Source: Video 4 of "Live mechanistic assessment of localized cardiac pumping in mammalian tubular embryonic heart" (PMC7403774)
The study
The authors image the beating, valveless heart tube in live, cultured wild-type CD-1 mouse embryos at embryonic day 9.25 with optical coherence tomography (OCT). They measure lumen area and blood flow in the right ventricle, left ventricle and outflow tract, and ask how local wall movement relates to local flow.

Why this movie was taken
It covers the outflow tract region, in one embryo kept at 37°C and 5% CO2. There are no dyes or fluorescent markers. Grey is structural OCT signal (tissue scattering); the colour overlay is Doppler OCT, reporting the velocity of moving blood along the imaging beam. The colour key is not given in the text. Single view, reconstructed by synchronizing data acquired over many heartbeats, at an equivalent 100 volumes per second (10 ms steps). The printed clock runs from 0 to 0.550 s. Scale bar 120 µm.

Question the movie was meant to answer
How do the lumen and the blood flow in the outflow tract change over the heartbeat cycle?

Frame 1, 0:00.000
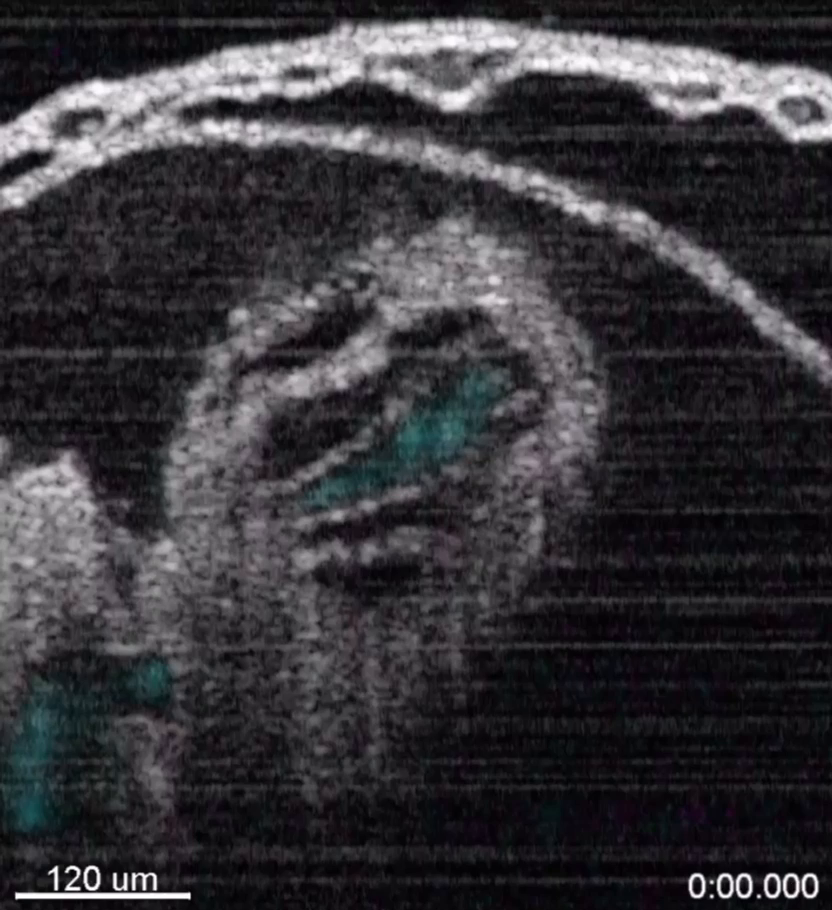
The outflow tract is the arterial end of the embryonic heart tube, which receives blood ejected by the right ventricle and passes it on toward the aortic sac and arch arteries. At this stage its wall is an outer sleeve of beating myocardium, a weakly scattering layer of cardiac jelly and a thin endocardial lining. Here these probably correspond to the grey outer ring, the dark gaps and the fine strands bordering the blood. Above the heart, a vessel-bearing layer, probably yolk sac, overlies a thinner membrane.

There are no formed valves yet. In other embryonic hearts, a contraction wave travels from ventricle to outflow tract, and squeezed jelly helps the endocardium close the lumen and limit backflow. The experiment asks how far local wall movement, rather than pressure from upstream, accounts for flow here.

At clock zero, an arbitrary phase of the cycle, the outflow tract is open and carrying blood: an elongated, oblique lumen gives one sign of Doppler signal, strongest near its middle. Wide jelly spaces still separate endocardium from myocardium, so the lumen is not squeezed shut. Blood in a deeper channel beside the heart, of uncertain identity, moves with the same sign. Without the velocity key, one frame cannot tell forward flow from backflow, or filling from emptying.

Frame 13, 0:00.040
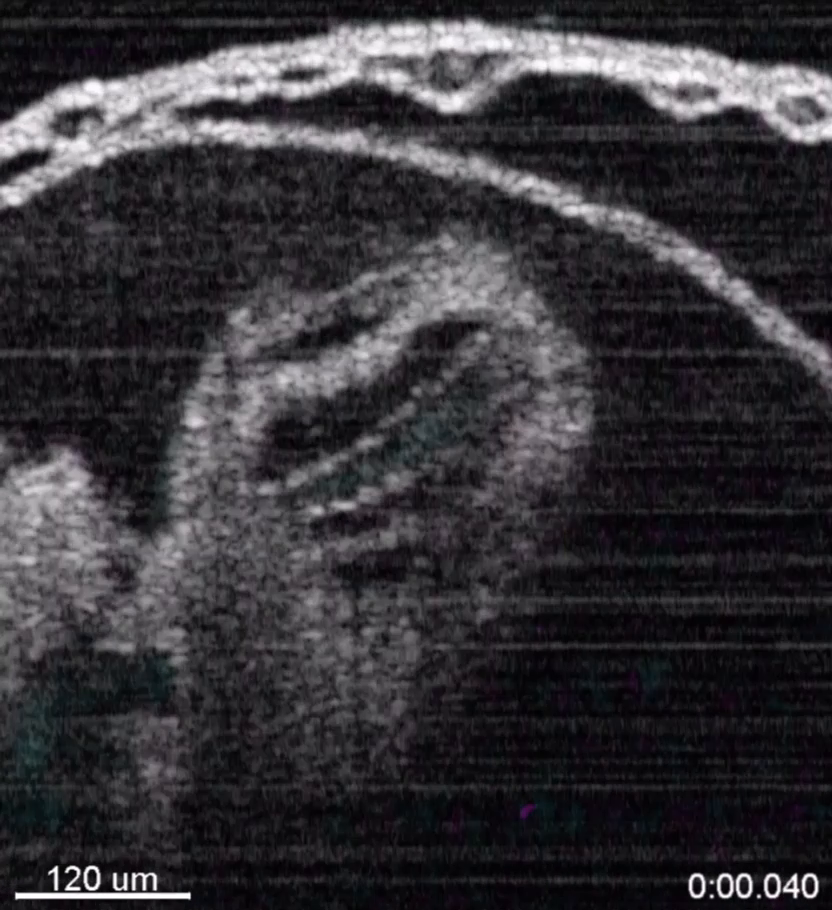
Blood in the outflow tract is slowing, and its lumen is narrowing as it does so. Over 40 ms the Doppler signal fades steadily to roughly a tenth of its peak without changing sign, so the flow decelerates with no sign of reversal yet. The two endocardial strands straighten and draw closer, so the lumen with its lining shrinks from about 55–67 to 44–53 µm across, while the outer myocardial sleeve moves in by only about 5–10 µm on its far side. A broad jelly space persists on the lumen's upper side, which fits jelly occupying the room the blood gives up, although tissue moving through this single plane could contribute.

Blood in the deeper channel slows too, but less: about a third of its peak signal remains. Blood there outlasting the outflow tract's flow fits a downstream artery that keeps moving while ejection from the ventricle ends, though its identity is not shown. The outflow tract wall may be recoiling or starting to contract around less blood; narrowing alone does not show that it is pumping. The lumen keeps nearly the same tilt, so a changed angle to the beam is a less likely cause of the fading signal.

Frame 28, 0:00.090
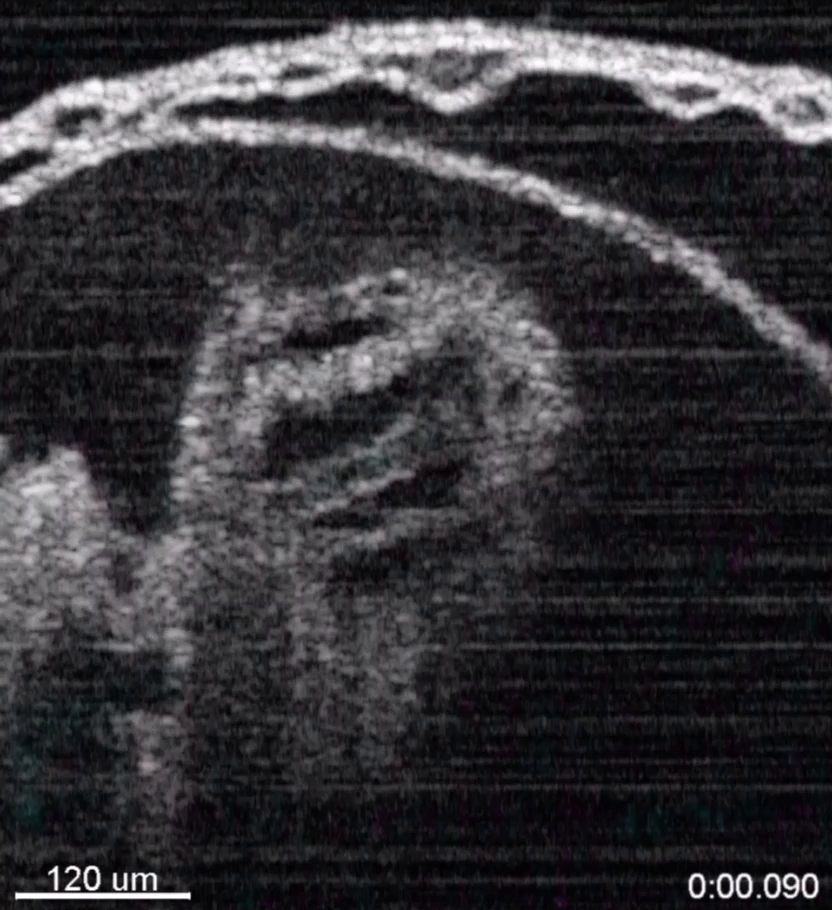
The outflow tract is now tightening on its far side, while its blood barely creeps on in the same direction. Over these 50 ms the far upper part of the myocardial sleeve sinks about 20 µm away from the overlying membrane and the far side moves in by 10–15 µm, whereas before mainly the inner layers moved. That suggests the muscle there is now shortening. The near upper corner does the opposite, rising by about 25 µm, so the heart is also turning or sliding through the plane, or that corner belongs to another segment.

The endocardial lumen narrows further, to under 40 µm with its lining, and loses definition first at its upper end, leaving a short slit with a faint Doppler trace. Jelly space shrinks beside that upper end and opens on the lumen's lower side, so the soft layer is probably being redistributed around the lumen as it closes.

Blood in the deeper channel fades more slowly and is now clearer than the trace in the tract. The far wall's clearest inward movement therefore comes with weak measured flow, which fits closing the tract after ejection better than driving a strong local pulse. No reversal is detectable, but very slow backflow could be missed.

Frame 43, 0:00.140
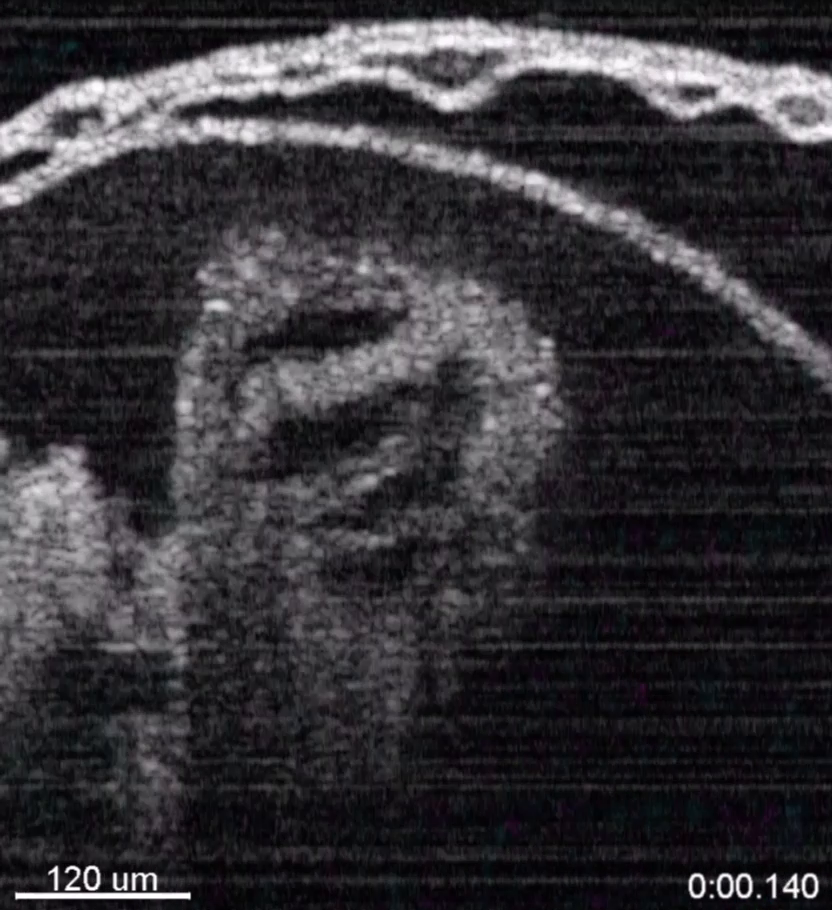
The outflow tract now reaches apparent closure, and measurable flow through it stops. The two endocardial strands meet during the first 30 ms and then press together as one band, about 26 µm thick, with no resolvable lumen. The tract's last Doppler trace is lost in the first 10–20 ms. The deeper channel still carries about a tenth of its peak signal at 0.12–0.13 s and is near the limit of detection by the end, so blood there runs on after the tract has closed, as expected of a draining artery. A sub-resolution slit or very slow flow could remain, but no reversal appears.

Jelly still surrounds the collapsed endocardium, most clearly above it and around its far end. Closure therefore does not require the muscle layers to touch: a ring of displaced soft jelly probably transmits a modest myocardial squeeze inward, as proposed for other valveless hearts [PMC6463132]. The far-side wall moves in further and looks thicker and sharper, which fits shortening muscle, although the wall's near upper corner keeps rising, so the tract is also shifting or twisting through this plane. Closure following the decline in flow favours a sealing role here over local propulsion.

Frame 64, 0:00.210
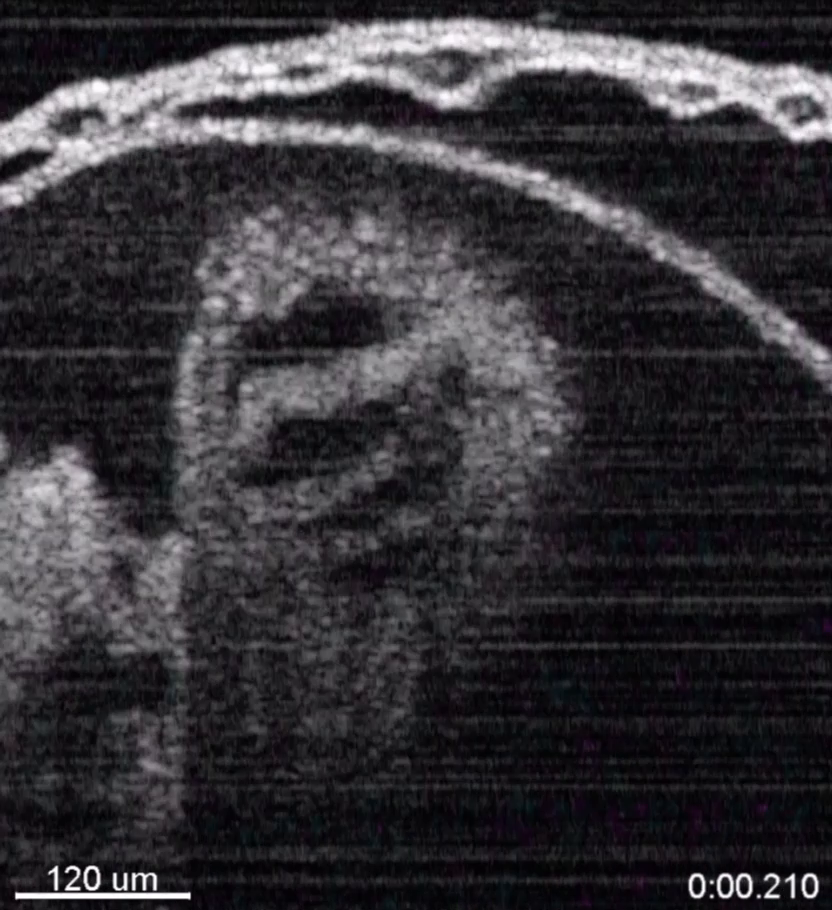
The outflow tract stays shut: for these 70 ms the endocardium remains a single band, compacting slightly from about 26 to 21 µm, with no resolvable lumen. No Doppler signal appears there, and the deeper channel's last faint trace is gone, so the seal holds for about 90 ms in all. It probably isolates ventricle from arteries while the ventricle relaxes and refills, though filling cannot be seen in this plane.

The surrounding wall is not still. Its near and middle upper parts rise toward the overlying membrane and thicken, while the far side stays at its most inward position until about 0.18 s. The far upper shoulder then begins to rise again, and the jelly gap around the endocardium's far end becomes narrower and less distinct. The far wall held inward fits sustained myocardial shortening that keeps jelly pressed against the lumen, and its first outward movement may be early relaxation, although twisting or sliding through the plane could look similar. The pocket above the thick inner band becomes shorter and taller without any flow; whether it is jelly or a space between folds of the heart is uncertain. Wall movement without measurable flow shows that local motion alone does not drive blood at this phase.

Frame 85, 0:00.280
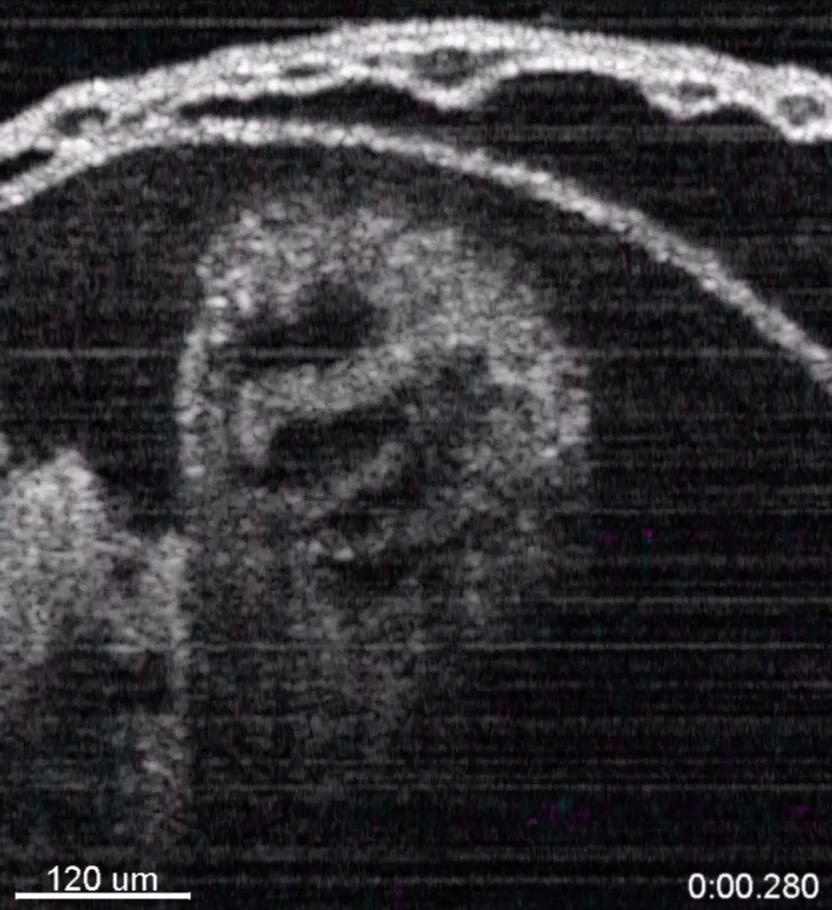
The outflow tract stays closed and without measurable flow, extending the seal to about 160 ms. The endocardium is still a single band with no resolvable lumen, and neither it nor the deeper channel regains a Doppler signal. Ejection has therefore not resumed, although flow below detection remains possible.

Around the seal, the outer wall slowly expands at its upper far shoulder and moves slightly outward on the far side. The weakly scattering space at the endocardium's far end, which had narrowed earlier, opens again, most clearly in the last 20 ms. This could be the myocardial sleeve starting to relax, with jelly flowing back into the room it gives up. However, the endocardial band also looks shorter and steeper, so twisting or sliding through the plane explains some of the change. If relaxation has begun, loosening the wall is not enough to reopen the lumen; blood pressure from the ventricle is probably needed to part the endocardium.

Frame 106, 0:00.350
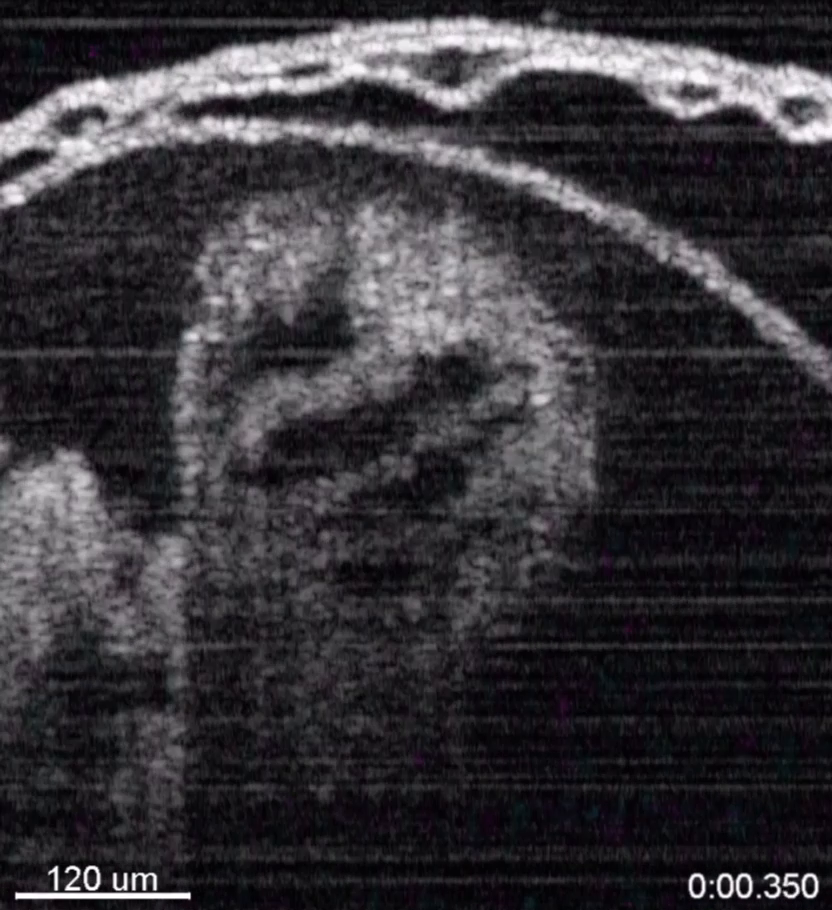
The outflow tract stays sealed, now for about 230 ms, while the wall around it seems to relax and re-form its jelly layer. The endocardium is still a single band with no resolvable lumen. Neither it nor the deeper channel shows a sustained Doppler signal, so ejection has not resumed.

The band lengthens toward the far upper wall, mostly in the second half of the interval, and finally reaches it. The weakly scattering spaces on both sides become longer and clearer as the far wall edges outward. With no blood entering, jelly has probably flowed in along the tract as the sleeve loosens, though the plane may simply be cutting a longer stretch of collapsed endocardium as the tract untwists.

The uncertain pocket above the inner band sends a narrow cleft up into the outer wall, which favours a space between folds of the heart over jelly. Relaxation still looks insufficient to part the endocardium without upstream pressure.

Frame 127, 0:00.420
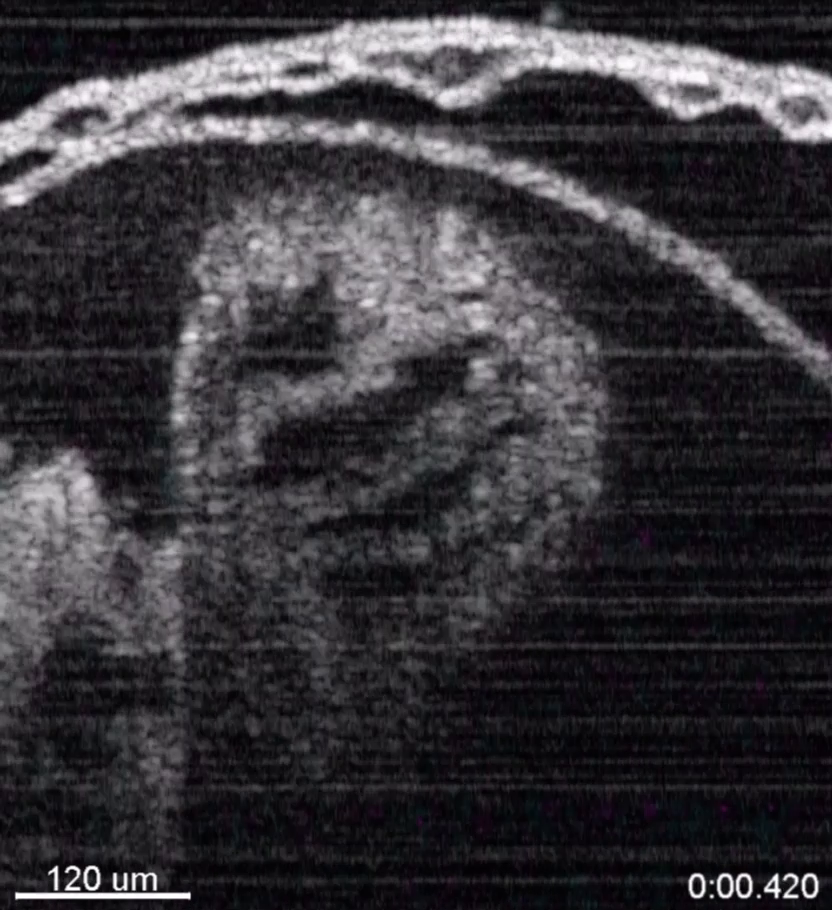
The closed outflow tract is starting to part, although no blood flow is measurable in it yet. The endocardial band begins to widen at its middle after about 0.37 s and at its near end some 10–20 ms later. By the end of the interval it has gone from about 22 µm to 32–39 µm, becoming a broad strip with grainy scattering inside, thickest toward its far upper end. Blood cells scatter light, so a little blood is probably seeping between the two endocardial layers, too slowly or too nearly perpendicular to the beam for Doppler to register. Alternatively, the plane may be grazing the endocardium obliquely as the tract moves.

Most of the widening comes from the lower layer moving away, while the upper one stays nearly in place. The jelly space below becomes a narrower, longer strip, which fits entering blood pushing soft jelly aside. The far wall also bulges slightly outward, consistent with a relaxed sleeve yielding. The deeper channel remains silent, so strong ejection has not resumed, and a low filling pressure in a loosened tract may be enough to begin the parting. The cleft above the inner band shortens again, probably as neighbouring folds shift.

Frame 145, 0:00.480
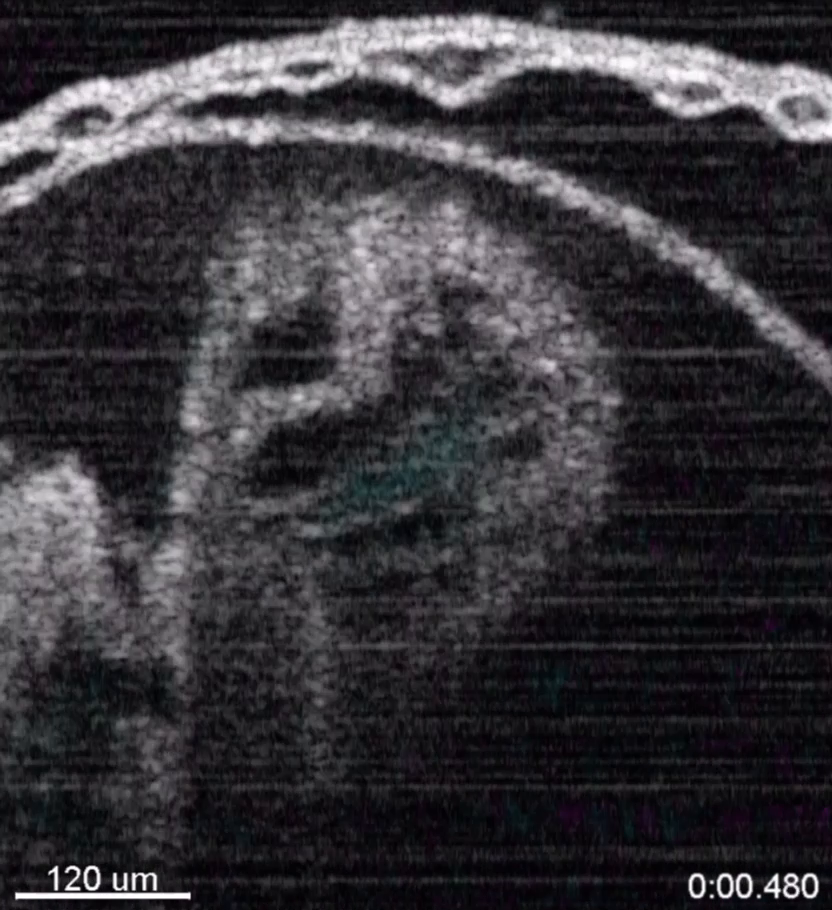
The outflow tract is reopening and blood is moving through it again, ending about 340 ms without measurable flow. A faint Doppler trace appears between the endocardial layers 30–40 ms into this interval. Over the next 20 ms it strengthens and spreads along the oblique lumen, in a single sign, to about a third of the peak signal. The endocardium had already parted into a broad, grainy strip, and it now widens faster, to 51–56 µm, so the earlier suspicion of slow blood entry gains support.

The outer sleeve bulges outward on its far side by about 5 µm, and a weakly scattering space opens toward the upper far wall, mostly in the last 20 ms. Jelly there is probably being displaced by the filling lumen, although tissue moving through the plane could contribute. The deeper channel regains only a trace by the end, so it follows the tract rather than leading it, as a downstream artery would.

Because the wall had seemed relaxed and the endocardium had begun to part well before flow resumed, neither step alone starts the pulse; pressure from the right ventricle is the likelier trigger. Suction from the widening tract cannot be excluded, since wall expansion and flow now rise together.

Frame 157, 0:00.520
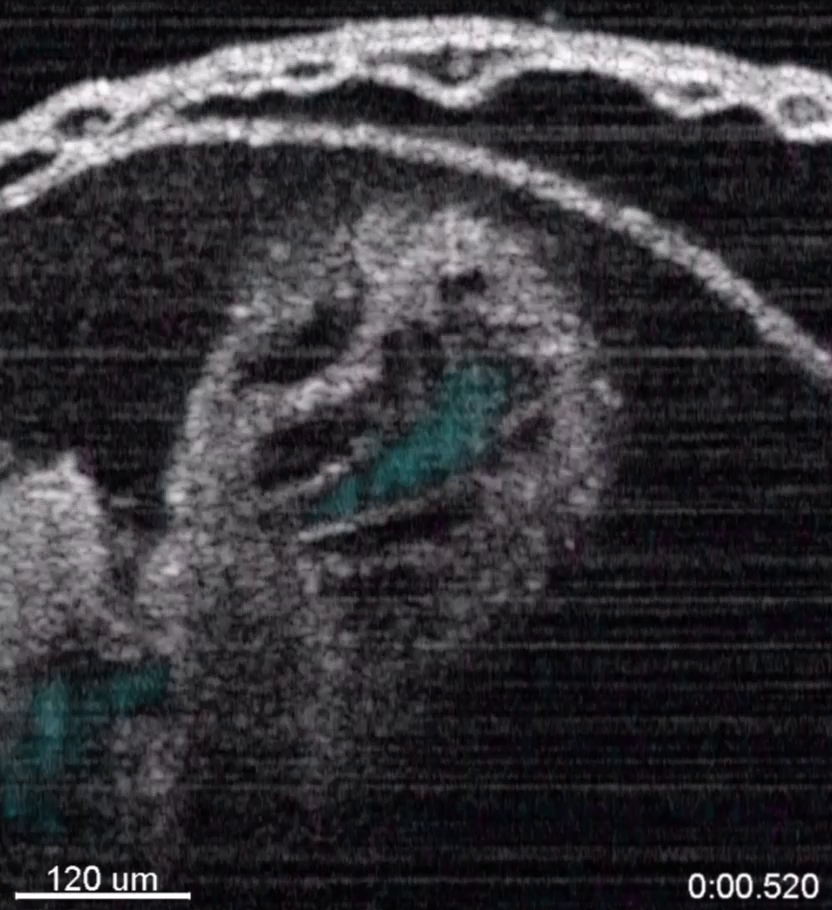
Blood is surging through the outflow tract again. The Doppler signal strengthens mostly in the first 20 ms, then extends to the upper far end of the lumen and largely levels off. Its sign matches the flow before closure, so this cycle shows pulses one way and no detectable reversal, most simply forward ejection.

The endocardial layers stand out as separate strands, with moving blood filling the lumen between them, now 60–66 µm across with its lining. The deeper channel recovers too, but about 10–20 ms behind the tract, which fits the pulse passing from the tract into an artery rather than both being driven at once. The source of the pulse is probably right ventricular contraction.

The outer sleeve does not widen further. Its near upper shoulder sinks inward by about 55 µm, its fastest movement so far, flattening the pocket beneath, and the far side draws in slightly. That shoulder may be contracting muscle near the ventricle or an adjoining fold carried along by it. Suction from an expanding wall, left open earlier, now looks less likely to sustain this flow, although shift through the plane could hide expansion elsewhere. Blood pressure is probably parting the endocardium and rearranging the jelly, whose space above the lumen's near end shrinks.

